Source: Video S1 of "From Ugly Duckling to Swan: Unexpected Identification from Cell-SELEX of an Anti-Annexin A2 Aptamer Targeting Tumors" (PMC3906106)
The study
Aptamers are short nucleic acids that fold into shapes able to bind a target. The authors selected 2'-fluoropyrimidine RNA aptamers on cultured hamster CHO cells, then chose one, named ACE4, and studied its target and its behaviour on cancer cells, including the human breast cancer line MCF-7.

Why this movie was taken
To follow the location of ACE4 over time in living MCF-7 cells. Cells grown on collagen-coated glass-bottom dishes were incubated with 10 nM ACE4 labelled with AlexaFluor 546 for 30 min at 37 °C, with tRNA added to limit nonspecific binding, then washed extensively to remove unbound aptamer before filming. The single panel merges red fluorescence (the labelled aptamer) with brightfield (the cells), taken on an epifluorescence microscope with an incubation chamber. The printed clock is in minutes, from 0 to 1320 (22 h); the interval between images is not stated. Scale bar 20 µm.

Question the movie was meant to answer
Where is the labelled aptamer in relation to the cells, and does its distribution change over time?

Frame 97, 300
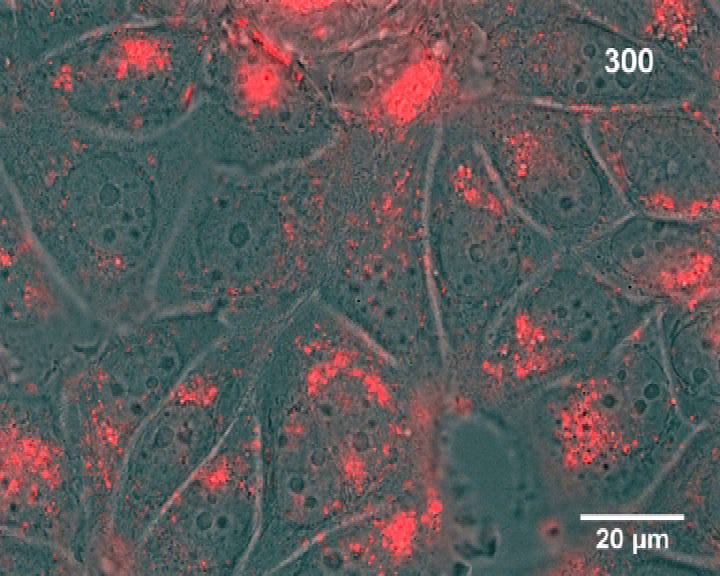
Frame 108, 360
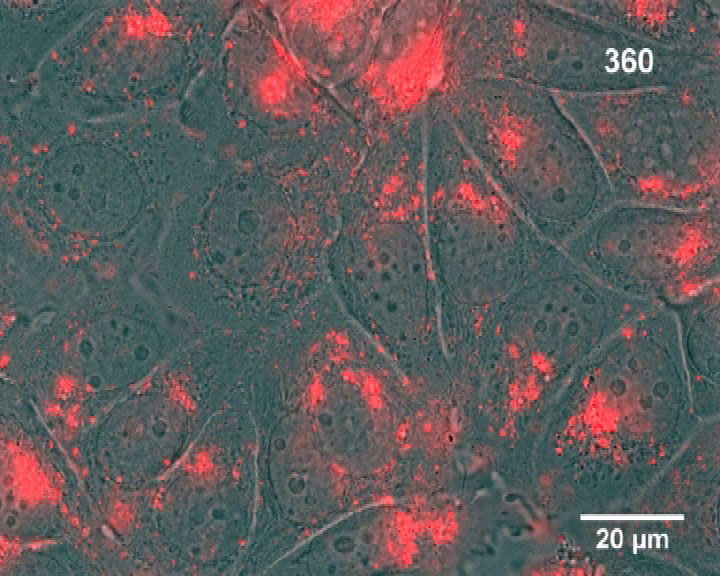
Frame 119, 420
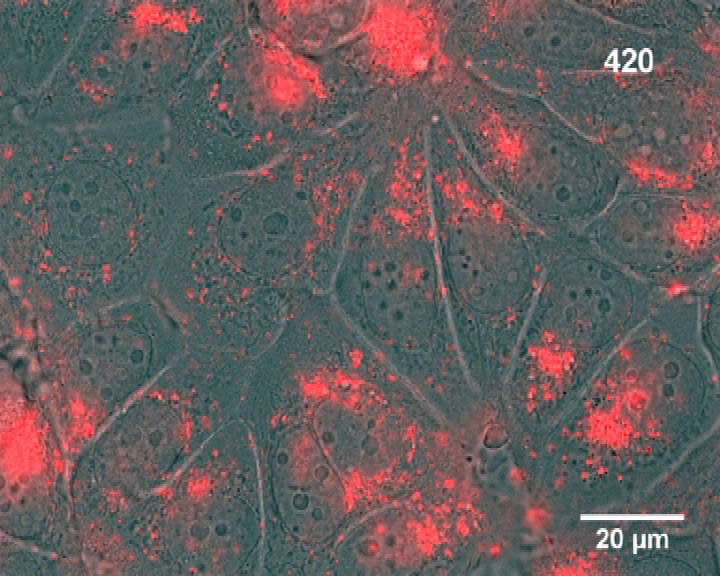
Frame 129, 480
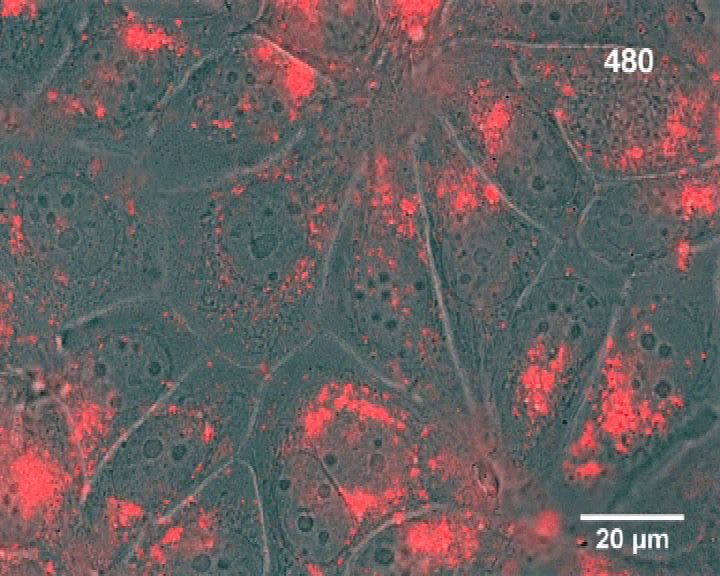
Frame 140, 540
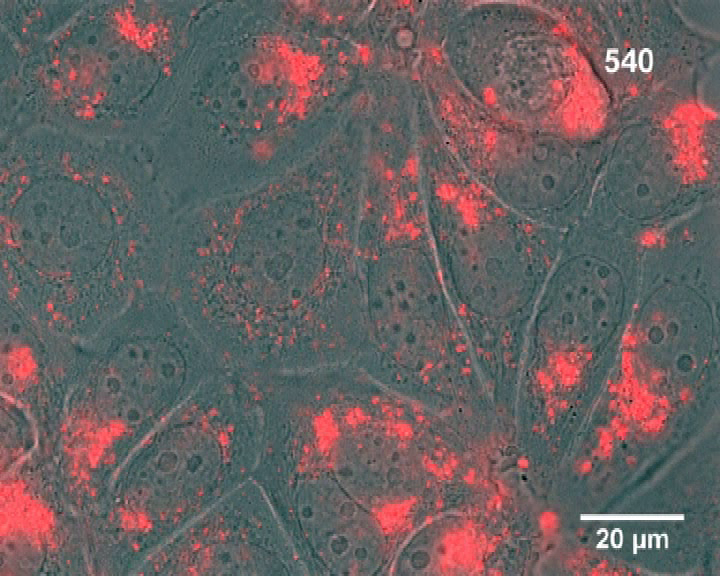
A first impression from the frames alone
ACE4 clusters seem to sit on the side of the nucleus facing the recently closed gaps. Frames: at 360-480 min several clusters in the upper half lie toward the point where contacts converge beside the former upper gap, while two lower-right cells hold theirs toward the former lower gap. The right-hand cells keep clusters on their upper side before and after the later tear. Established: cells at wound edges often place the centrosome and Golgi ahead of the nucleus, and endosomes or lysosomes can gather there. Inference: vesicle position may report tissue-level polarity, not just random transport within each cell. Few cells are in view, so chance alignment is possible.

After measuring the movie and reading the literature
Aptamer clusters near closed gaps often face them
In one movie, 7 of the 11 cells nearest two closing gaps, but no significant share of all 18 cells, hold their swallowed fluorescent aptamer on the gap-facing side of the nucleus; a similar polarity is long known for the Golgi, and whether the gap causes it was not tested.

The tests that would decide the interpretation, with centrosome, Golgi or lysosome markers in other fields, cannot be run here: there is one movie, one field and no control. The frames named contain three distinct images.

The field as a whole does not show the pattern. I outlined nuclei on the brightfield and measured the vector from nucleus to bright vesicles. Of 18 cells, 7 face the nearer focus clearly and 7 face away; mean cosine 0.21, p = 0.10. Among the 11 cells within 230 px, about 43 um, 7 face it clearly and 1 faces away. A rotation test corrected for picking the distance gives p = 0.001, though it treats neighbours as independent; random target points are beaten only at p = 0.02-0.04, and the 5 very nearest cells average only 0.46. So the observation holds for a group of neighbours.

Could cell shape explain it? I first thought so, on a median from 13 cells. With 17 outlined cells and a proper geometry-only prediction this weakened. Clusters match the cytoplasm offset in 8 of 17 cells, and oppose it in 3. In the 9 outlined cells within 210 px, shape predicts a cosine of 0.34 and 0.85 is observed (p = 0.007); the excess is absent at shorter cutoffs (n = 4-5, p = 0.17-0.22) and not significant over all 17 (p = 0.064). H, K, L and R are largely explained by shape. F and G are not: their cytoplasm is evenly split, yet 95-99% of the extranuclear red lies above the nucleus. An internal axis is a fair inference there, but nothing shows a centrosome.

Gap closure is not shown to cause anything. K, L and R faced the lower gap while it was open at 180 min, and G faced away from it. The later tear gives no alignment at 960 min and moderate alignment at 1080-1200 min that does not beat random points; its best cells seem to have pointed the same way beforehand. Cell E's vesicles form a cap at the tear by 840 min, but E looks mitotic and is being pulled.

The source paper's passages report internalisation and retention and mention no orientation; Figure 6 ends at 180 min. The nearest paper opened, PMC3846482, measured Golgi orientation at wound edges with the same vector. What remains new is only the aptamer label at small spontaneous gaps. I leave the interpretation open and the interest low.

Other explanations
1. Cell geometry alone: the cluster goes where the cytoplasm is (about 30%). For: H, K, L, R have 82-99% of cytoplasm on the focus side; red matches the cytoplasm offset at >0.9 in 8 of 17 outlined cells. Against: 3 of 17 are <0, mean 0.47, median 0.61; near cells exceed the geometry-only prediction. My first run on 13 cells gave a median of 0.97 but mean 0.57; the median overstated it.
2. Chance or shared neighbour orientation in one field (about 30%). For: whole field p = 0.10; far cells about -0.3; random-target p only 0.02-0.04; foci chosen from the same picture; neighbours not independent. Against: corrected rotation p = 0.001.
3. Response to the later tear. For: c, d, e face it at 0.92-0.97 at 1080-1200 min. Against: by eye they seem to be the earlier H, G, F, already pointing up; f (-0.61), a (-0.37) at 960 and i (-0.95, -0.98) at 1080-1200 do not face it. E changes from ring to cap by 840 min but looks mitotic and is being pulled by the tear.
4. Display or focus artefact. Clusters saturate and the merge is rescaled, but thresholds 50-110 give the same result. Blurred piled-up cells at the top were left out.

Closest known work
PMC3846482 (opened), nearest: Golgi oriented toward the wound edge, measured by nucleus-to-Golgi vectors in scratched ECV304 cells; it states that Golgi and centrosome lie in front of the nucleus facing the leading edge in most polarised or migrating cells. Same: the vector and the free-edge axis. Different: Golgi rather than aptamer vesicles, deliberate scratch, many cells. What is left as new: only the label (an Annexin A2 aptamer), MCF-7 cells, and small spontaneous gaps, in one field.
Search openings only, not opened: PMC5021942 and PMC7593626, Golgi/centrosome reorientation; PMC12227070, Rab25 vesicles at the leading edge; PMC10354229, perinuclear endolysosomes; PMC7290758, Golgi encircling the nucleus in G2. None of my searches returned aptamer vesicles measured relative to a gap.

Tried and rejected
Whole-field alignment (p = 0.10; 7 of 18 for, 7 of 18 against). Closure as trigger (K, L, R aligned before; G facing away from the open gap). The later tear as independent support (fails random points). E as tear response (mitosis and retraction confound). Cell geometry as the full explanation, which I first favoured, rejected for the near cells by the new test. Annotation limits: N scores differently with Voronoi regions (-1.00) and hand outline (0.90 with nuclear red; 0.42 without); P and Q overlap, and P has 0.21 against 0.87 by method; T had too little red in the outline. F and G lie almost equally far from both foci, so their nearest-focus scores flip at 480-540 min although the clusters stay put; both foci were therefore scored.

